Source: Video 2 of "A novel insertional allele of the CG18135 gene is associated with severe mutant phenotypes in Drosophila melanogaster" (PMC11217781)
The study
The authors examine a new insertion of the P{lacW} transposon in the first intron of a CG18135 transcript, a gene whose function had not been studied genetically in the fly. They follow individuals from embryo to adult, score adult anatomy and behaviour, and measure gene expression.

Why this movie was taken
It is part of the description of adults presumed homozygous for the insertion (selected as larvae lacking the GFP balancer). One adult is shown in a single, ordinary colour view, with no fluorescence. The flies have a white-minus background, so eye colour comes from the mini-white gene carried by P{lacW}. It is not stated whether this fly left the puparium by itself or was freed by hand. Its age and sex, the frame interval, the playback speed and the scale are not given; there is no clock or scale bar. No control fly is shown.

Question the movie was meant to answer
What posture does an adult of this genotype hold, and what, if anything, do its body and legs do over time?

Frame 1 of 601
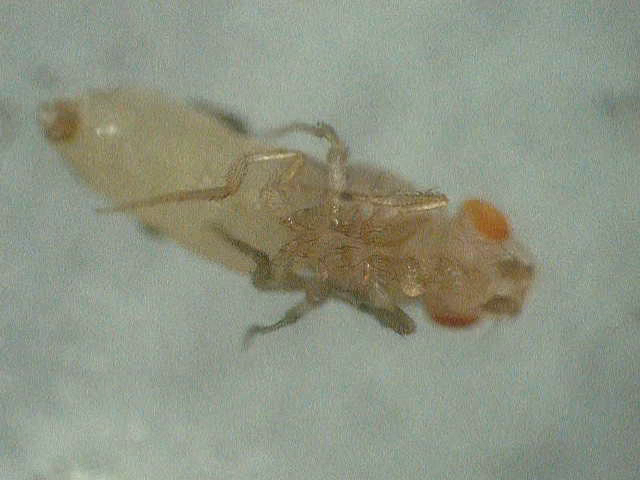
This is a whole adult fly lying on its back, and the question is whether its nerves and muscles can move the legs and right the body. In a healthy adult, motor neurons in the thoracic ganglia drive opposing flexor and extensor muscles across each leg joint, with feedback from sense organs in the leg. In wild-type flies, losing foothold normally prompts leg waving and a rapid righting response. The experiment probes what remains of this behaviour in a presumed homozygote for the P{lacW} insertion in CG18135. Mini-white in the transposon accounts for the pigment in both eyes.

The fly has completed much of its adult patterning: it has a head with eyes, a thorax with jointed, bristled legs, and formed terminalia. The legs are bent at several joints, some over the thorax and abdomen and others out to the side, and none supports the body. The abdomen is long, distended and weakly tanned, and no broad, flat wing blades are evident. In other flies this look is typical soon after emergence, before bursicon-driven wing expansion and tanning are complete, so the fly is probably young or arrested at that step. A single frame cannot tell paralysis, weakness or death from a pause between movements.

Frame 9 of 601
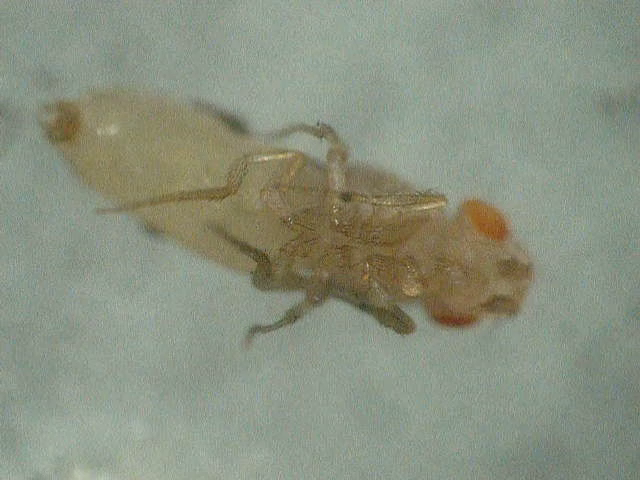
The fly makes no clear leg stroke or righting attempt over these first frames. All the visible legs keep the same joint angles, including the hind leg lying across the abdomen and the legs held out beside the thorax, and the abdomen keeps its distended outline. The front of the head and the terminalia shift very slightly, but too little to separate a weak muscle contraction from image jitter.

The held flexion could come from steady motor-neuron drive, or from the passive stiffness of joints and resting muscle with no drive at all, so posture alone does not show that the neuromuscular system is active. Because the frame interval is unknown and only eight frames have passed, this stillness may be just a pause between movements. It does not yet favour paralysis or death over weakness, nor link the posture to loss of CG18135 function.

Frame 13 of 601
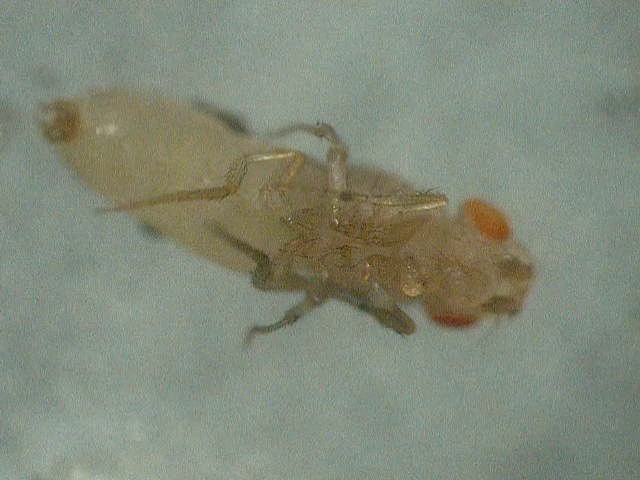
The fly makes no movement here that can be credited to its muscles, and its legs stay still. The terminalia and the front of the head ease slightly apart over these few frames, which looks like an axial stretch. But the surface beneath the fly spreads outward with them on both sides of the body, so a small change of focus or magnification explains the shift better than the body wall.

The distinction matters because such a stretch would mean something. In an insect with a soft, distended abdomen, muscles squeezing the body wall can push hemolymph along the body and lengthen it, and newly emerged wild-type flies use such pressure to expand. Working abdominal or neck muscles would move the ends of the fly against a fixed surface, and that is not seen. There is still no stroke and no righting attempt, so paralysis, death and a simple pause all remain open.

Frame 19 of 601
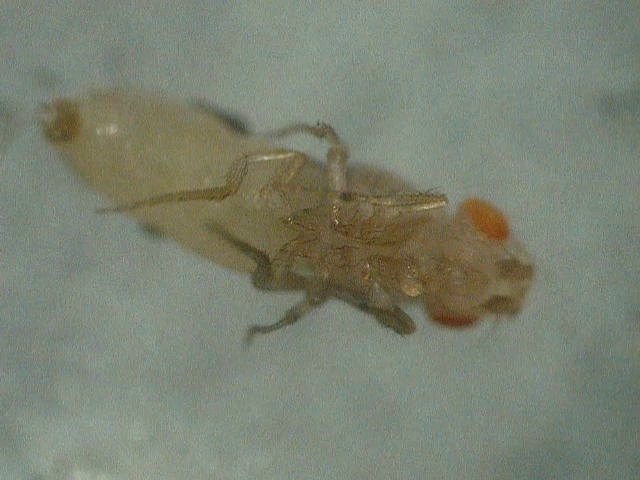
The fly holds its posture, with no leg stroke and no attempt to right itself. Every leg I can follow keeps its joint angles and tip position, including the hind leg over the abdomen and the splayed legs beside the thorax. The abdomen keeps its outline, and the terminalia and front of the head neither extend nor draw in by more than the surface beneath them does.

There is thus still no evidence of working abdominal or neck muscle, and no pumping cycle of the kind a newly emerged fly might use to expand. The legs are either at rest or held by steady, balanced flexor and extensor tone, which this view cannot separate. So few frames of unknown duration still fit a pause as well as paralysis or death.

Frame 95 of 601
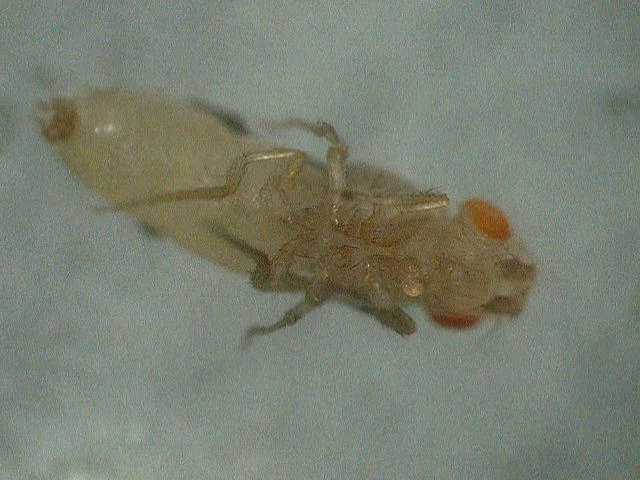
The fly still makes no leg stroke or righting attempt over this longer stretch, so any motor output reaching the limbs is too weak or too steady to move a joint. The hind leg over the abdomen, the foreleg reaching toward the head and the splayed legs all keep their angles, and no tarsus visibly curls or twitches. The abdomen keeps its swollen outline, with no pumping that would push hemolymph forward.

Head and terminalia again lie very slightly farther apart, but the hind-leg tip and the surface beneath the fly shift outward too, so a small focus or scale change explains this better than body-wall muscle.

Sustained stillness makes a brief pause between strokes somewhat less likely, though the unknown frame interval limits this. Weakness, paralysis, rest and death all remain possible, and with no control fly the inactivity cannot be assigned to CG18135.

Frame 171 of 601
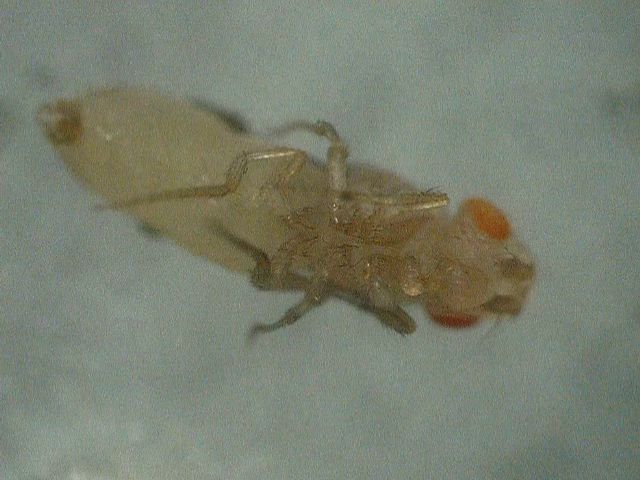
The fly has probably moved the tip of its abdomen, the first sign that some muscle may still be working. Partway through this interval the terminalia draw toward the thorax by about 1% of body length within a few frames, then stay there. The glint on the cuticle just in front breaks up and dims at the same moment, so that surface has tilted or changed curvature. The surface beneath the fly and the leg tips keep their places, and glints on the thorax and legs stay, which argues against a lighting, focus or camera change.

A small contraction of the muscles that shorten or bend the last segments would do this, driven by motor neurons in the abdominal ganglion. Passive settling of soft, fluid-filled cuticle remains possible, since there is no return or repeat.

The legs make no stroke. One splayed tarsus perhaps straightens slightly, but too little to count. If the abdominal movement is active, the fly is alive and its legs are inactive or weak, with no righting attempt.

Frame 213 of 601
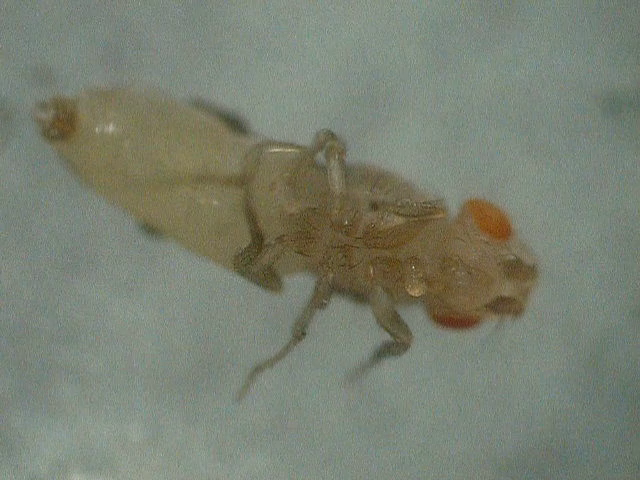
The fly is alive, and its motor neurons can drive leg muscles: several legs now move actively while the body stays on its back. The abdominal tip, held toward the thorax until now, slides back to its earlier place just as the legs start. That return makes muscle contraction and relaxation a better account of the earlier shift than passive settling.

The foreleg near the eye is among the first to move, tilting inward and folding more tightly, while the middle leg on its side draws in its trailing tarsus. On the other side the middle leg extends, sweeps fast enough to blur, bends back toward the body, then straightens outward again. Passive settling would not reverse like this, so flexors and extensors are probably contracting in turn. Beside it, the foreleg swings clear of the thorax and bends distally, and the hind leg changes its angle over the abdomen.

This rules out the death and complete leg paralysis I had left open. The movements resemble the leg waving of an overturned fly, but the legs find no grip and the trunk does not roll. Weak force, poor coordination or simply lack of a foothold could each explain that.

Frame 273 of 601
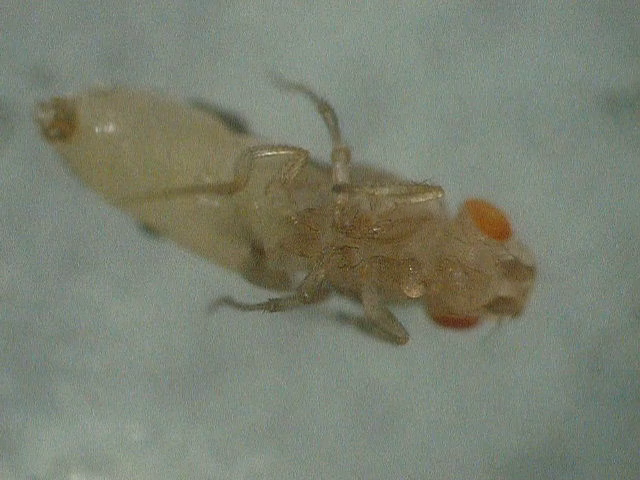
The fly sustains leg waving as a repeated motor pattern, so its thoracic circuits can reverse flexor and extensor drive over and over. On the more active side, the foreleg opens to full or nearly full reach about four times and folds its tibia under the femur between them. The middle leg beside it is drawn back along the body and reaches out three times. The hind leg on that side joins now and then, its tibia swinging rearward over the abdomen, mostly while the middle leg is drawn back. Across the body, the middle leg snaps to full reach about four times and curls after each, so paired middle legs both have working extensors.

The foreleg near the eye moves too, tilting outward from the thorax and back more slowly, while the hind leg beside it shifts little. The active fore and middle legs sometimes fold or extend together, but more often one reaches while the other is drawn back, as neighbours do in normal fly walking.

Limb paralysis is thus unlikely to explain the failed righting. Unspread wings alone are also a poor explanation, because wingless adults can right themselves with their legs [PMC6710004]. The trunk still does not roll, perhaps because the legs find no foothold or push weakly.

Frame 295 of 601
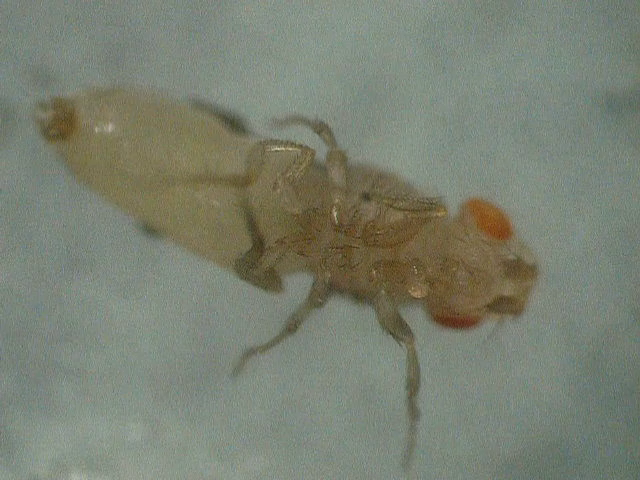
The fly keeps waving several legs, but their timing relative to one another is loose, as if each leg's local circuit cycles partly on its own. On the more active side, the foreleg starts to open, refolds, straightens to full reach, folds and straightens again, so its extensors can open the tibia over a wide range. The middle leg behind it swings out, draws back and folds tightly, then swings out again. One foreleg extension falls while that middle leg is drawn back, and the next while it reaches out, so they do not follow one fixed rule. The hind leg swings its tibia rearward once, as the middle leg is drawn back.

Across the body, the middle leg curls, snaps to full reach again, then progressively curls. The foreleg near the eye sweeps inward from an outward tilt, settling closer to the thorax, and the hind leg on that side stays nearly still.

In other insects, load and contact signals help lock legs into a gait, so unloaded legs probably couple weakly here, though faulty coordination is also possible and brief phases could be missed. The trunk still does not roll.

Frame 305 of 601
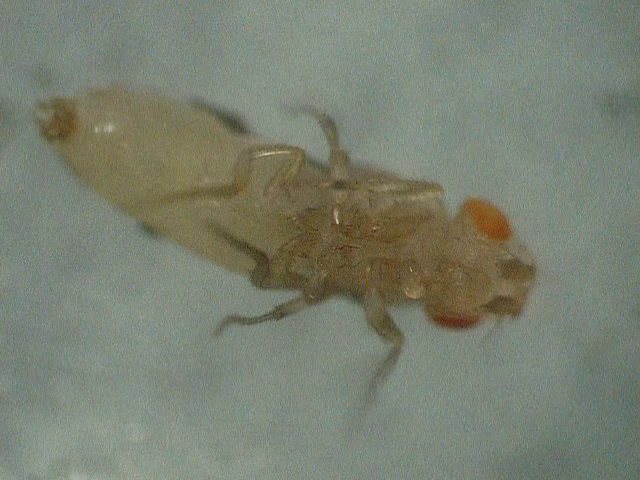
The fly now moves all six legs at least a little, so none of their motor pools is silent. The hind leg on the more active side keeps its bend until late in the interval, then its knee draws in toward the thorax and its tibia swings rearward over the abdomen. Across the body, the foreleg near the eye tilts outward again and the bent hind leg slides slightly toward the terminalia. The eyes and ventral thorax barely shift, so these are leg movements rather than a trunk roll.

The more active foreleg straightens, folds at the knee, partly opens and folds again, while the middle leg behind it draws steadily back and stays there. The opposite middle leg snaps to full reach, then curls again. Fast strokes beside slow, held postures suggest differently timed drive to each leg, probably from partly independent local circuits. Their combined effort still does not right the body.

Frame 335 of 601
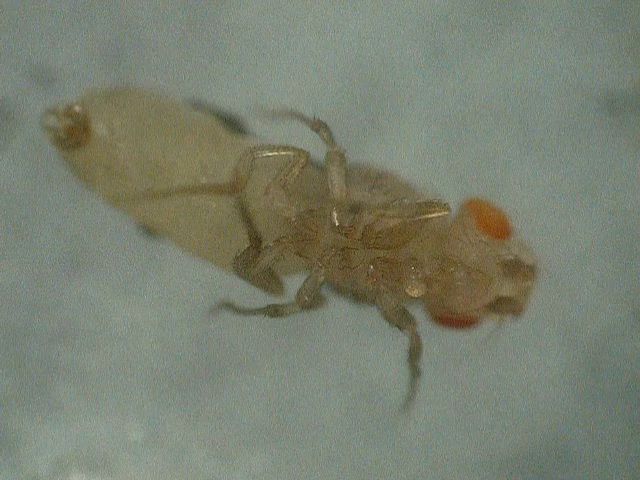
The fly draws its abdominal tip toward the thorax again, much farther than before, so abdominal muscles probably contract as part of the struggle. The terminalia travel about 3% of body length forward and toward the more active side, and the glint in front of them fades as the cuticle tilts. The tip is still displaced when the interval ends.

The foreleg near the eye first stays lifted outward across the flank, then swings in toward the ventral midline with its coxa, uncovering the flank behind it. The outline of that flank does not change and the head moves little, so this exposes the side of the thorax without a clear trunk roll. It comes just after the opposite middle leg snaps to full reach.

On the more active side, the hind leg stays swung rearward for much of the interval, then returns outward. The foreleg folds tightly, opens to full reach, then begins to bend, while the middle leg behind it reaches out briefly and draws back. Legs and abdomen thus become active together, which could be a whole-body righting effort, but the thorax stays supine and no leg visibly grips.

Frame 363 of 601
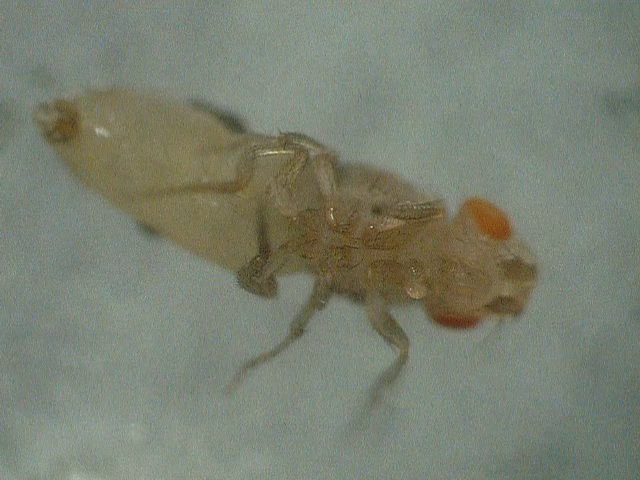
The fly's two most active legs now alternate, so their local circuits are probably coupled, at least in this bout. Each time the middle leg on the more active side is drawn back, the foreleg ahead of it is opened toward full reach. As the middle leg reaches out, the foreleg is usually folded or half-bent. This holds over about three cycles, so my earlier description of loose, largely independent timing now looks too strong. In walking flies, neighbouring legs also alternate, but brief phases could be missed here.

The hind leg on that side joins the rhythm. During each middle-leg retraction its knee draws in and its tibia swings rearward over the abdomen, briefly the first time and fully the next two, and then it returns. Hind and middle legs therefore draw in together, unlike neighbours in a walking tripod. Across the body, the middle leg slowly folds against the hind leg, while the foreleg tilts and stays tilted.

Late on, the abdominal tip slides back from its drawn-in position and the glint returns while the head stays put, as expected if a sustained abdominal contraction is relaxing. The thorax does not roll, so the better-coordinated strokes still do not right the fly.

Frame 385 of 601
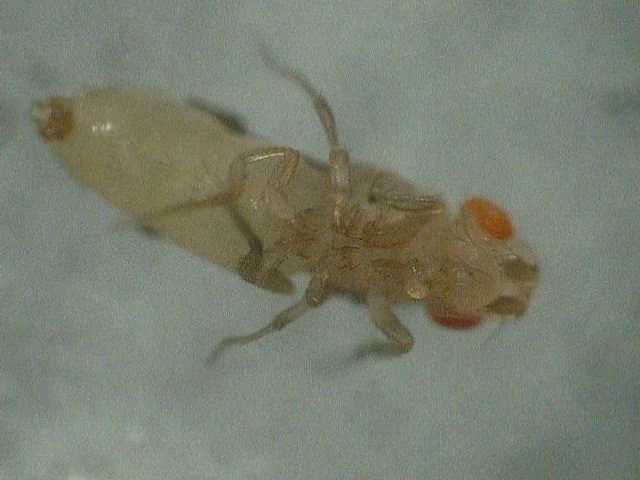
The fly continues to drive three legs on its more active side rhythmically, with the hind leg as a repeating unit: twice its knee draws in and its tibia swings rearward over the abdomen, then returns, fully the first time and partly the second.

The strict alternation I described between fore and middle legs does not hold here. The foreleg is at full reach when the middle leg is first drawn back, but later both reach out together, and by the end the foreleg is folded while the middle leg is being drawn back. The hind leg's two swings also fall at different middle-leg phases, one of them while the middle leg reaches out. Coupling is probably real but loose, as might be expected without ground contact, although disturbed coordination could look the same.

Across the body, the middle leg stays folded, then snaps to full reach within a few frames, and the neighbouring hind leg's bend shifts rearward. The thorax does not roll with this stroke, perhaps because the leg's tip meets no surface. The abdominal tip meanwhile completes its return and comes to rest slightly behind its earlier place.

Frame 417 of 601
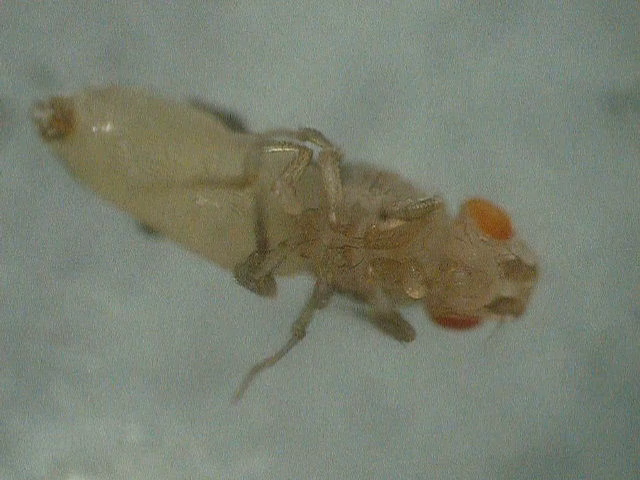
The fly's two most active legs alternate again, keeping the same count through two cycles. Each time the middle leg on the more active side is drawn back, the foreleg opens once, to nearly full reach, and then folds. Each time the middle leg reaches out, the foreleg is folded or still bent. This supports coupling between their circuits, although the strokes differ in length and phases could be missed between sampled moments.

The second middle-leg recovery comes in steps: its femur stays away from the body while the knee is bent, and only later does the tibia open. Muscles at the leg base and knee therefore probably receive separately timed drive. The hind leg behind it swings its tibia rearward quickly as the middle leg first draws back, holds it there, then returns past its starting angle as the middle leg reaches out.

Across the body, the middle leg folds quickly after its stroke and stays curled. The foreleg near the eye stays tilted outward, then swings inward within a few frames, uncovering more of the nearby flank. The flank's outline, the head and the abdomen hold their positions, so the trunk does not roll. Persistent, varied movement argues against simple limb paralysis, yet still does not right the fly.

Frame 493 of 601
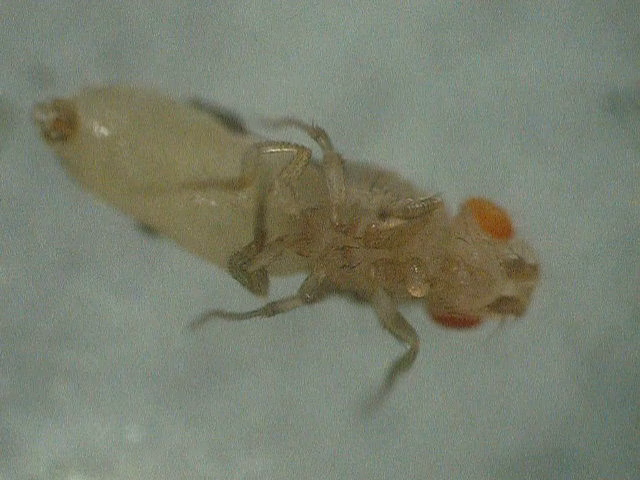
The fly keeps its fore and middle legs on the more active side coupled, but does not bring the opposite middle leg into the same rhythm. The foreleg opens about seven times. Most openings come as the middle leg behind it is drawn back, though at least twice both reach out together.

Across the body, the middle leg snaps to full reach only twice and curls slowly in between. Each snap comes while the foreleg is folded, and a foreleg opening follows as that middle leg is already starting to curl. At those moments the three legs can resemble the tripod grouping of walking flies, in which a foreleg and hind leg act with the opposite middle leg. But most foreleg openings have no such partner, so this is probably chance overlap or only weak coupling across the midline.

The hind leg on the more active side swings its tibia rearward several times, usually with the middle leg drawn back. The foreleg near the eye and the hind leg beside it contribute little, and the thorax and head do not roll. At the very end the abdominal tip begins to draw toward the thorax once more. Weak force, incomplete recruitment or lack of foothold could each explain the failed righting.

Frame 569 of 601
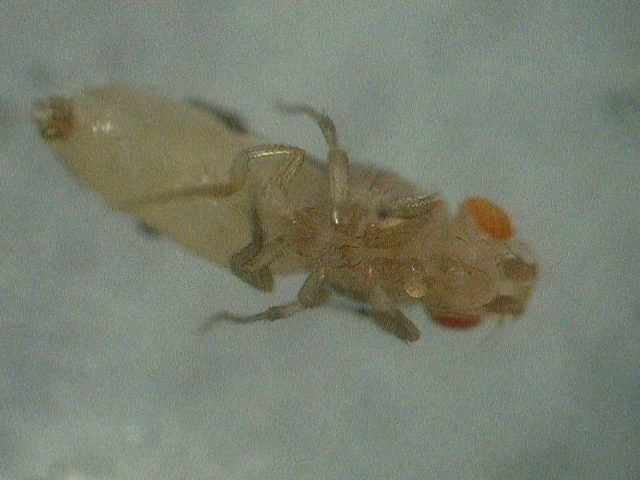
The fly couples its same-side legs more regularly here, while the opposite middle leg keeps its own slower timing. On the more active side, the foreleg opens about six times, each time with the middle leg behind it drawn back or withdrawing, and is folded or bent whenever that leg reaches out. The coupling is not complete, as both legs are sometimes folded together. The hind leg draws in its knee and swings its tibia rearward about five times, always with the middle leg drawn back, whether or not the foreleg is open. Hind and middle legs are therefore the more consistent pair, which a walking tripod would not predict.

Across the body, the middle leg stays curled, snaps to full reach twice while the foreleg is folded or folding, and curls again. The neighbouring hind leg shifts slightly rearward with a snap, perhaps passively, as that leg had been folded against it.

Early on, the abdominal tip completes a third, small excursion toward the thorax, about 1% of body length, and returns. Such repeats favour abdominal muscle over passive settling. Head and thorax do not roll. In the last few frames all legs stop with fore and middle legs folded, so the drive can pause, and with no visible foothold the fly remains unrighted.

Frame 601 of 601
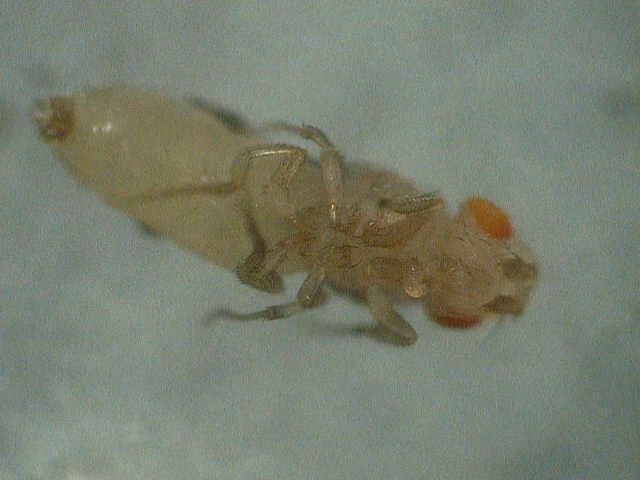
After a last burst of leg waving the fly falls quiet, so the rhythmic drive to its leg muscles has stopped or dropped to a level that no longer moves a joint. In that burst, on the more active side, the foreleg opens nearly fully twice while the hind leg's knee draws in toward the middle leg and then returns; the middle leg stays drawn back. The opposite middle leg curls further instead of extending, so its timing again stays separate. After that, all six legs hold their angles to the end.

The activity was therefore episodic, and the long early stillness was a pause. The closing stillness is much shorter and may be another pause like the brief one just before this burst. Resting joint stiffness or steady muscle tone could hold the final posture, and rest, fatigue or fading drive could explain the stop.

This fly can generate leg rhythms but never rights itself. Wild-type adults normally swing both hind legs forward together to grab the surface and lift the body [PMC6710004], and no such paired stroke appears here. Without a control, neither the failure nor the unexpanded-looking, pale state can be assigned to CG18135.

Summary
In flies, thoracic motor circuits drive opposing flexors and extensors at each leg joint, and an overturned adult normally waves its legs until it grips the surface and rights itself. Wild-type adults do this mainly by bringing both hind legs forward to grab and lift [PMC6710004]. This presumed homozygote lies on its back throughout. It makes no leg stroke until about frame 175; the tiny early shifts of head and tail are shared by the surface and are optical. Near frame 140 its abdominal tip draws toward the thorax by about 1% of body length, and it returns as the legs start near frame 180.

From then until about frame 580 the legs bend, extend and reverse repeatedly, with at least one brief pause. The foreleg and middle leg on one side and the opposite middle leg do most of the work. The same-side hind leg joins often, and the foreleg near the fully visible eye tilts in and out. Same-side fore and middle legs usually alternate, with exceptions, while hind and middle legs tend to draw in together. The opposite middle leg snaps out on its own, slower timing, so no lasting tripod forms. The abdominal tip draws in twice more, by about 3% of body length (frames 321–375) and 1% (near 499). The trunk never clearly rolls. After a last burst the fly is still again by about frame 581.

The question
The movie answers partly. This adult holds a supine posture with bent legs and a distended, pale abdomen (frames 1 and 95). It is alive and moves actively in a long bout: compare the folded legs at frame 95 with the extended foreleg at 295 and the opposite middle leg at full reach at 385. The fly is neither dead nor simply paralysed in its legs, yet it does not right itself. Weak force, soft cuticle, poor coordination or lack of foothold could explain that. The movie cannot give the speed or normality of these movements, or show that CG18135 causes them, because there is one fly, no time scale and no control. The paper's other movie, of a fly still in its puparium, is not a control for this one.

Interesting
1. The fly recruits its legs unevenly. The two hind legs never swing forward together, and one of them moves little, although hind and forelegs matter most for wild-type righting [PMC6710004]. This could reflect weak motor drive, joint or muscle defects, or only the way it lies. The asymmetry is clear, its cause unknown. Film more mutants and controls, on their backs and offered a small ball to grip, then examine muscles and motor axons.

2. The abdomen stays pale and swollen, and no spread wings are evident. The fly may be newly emerged, or stalled before bursicon-driven expansion and tanning. Untanned flies lacking the bursicon receptor can have legs too weak to support them [PMC2942807], so soft cuticle alone might explain poor righting. I am fairly sure of the look, not of an arrest. Time emergence, follow flies for hours beside controls, and test bursicon release.

3. The abdominal tip draws in and returns three times, the first starting before the leg bout and ending as it begins. Abdominal circuits may be aroused first, or the fly may be pumping hemolymph as emerging flies do. The movement is clear, its purpose a guess. Record many bouts with known timing, and test whether a gentle touch evokes the same order.

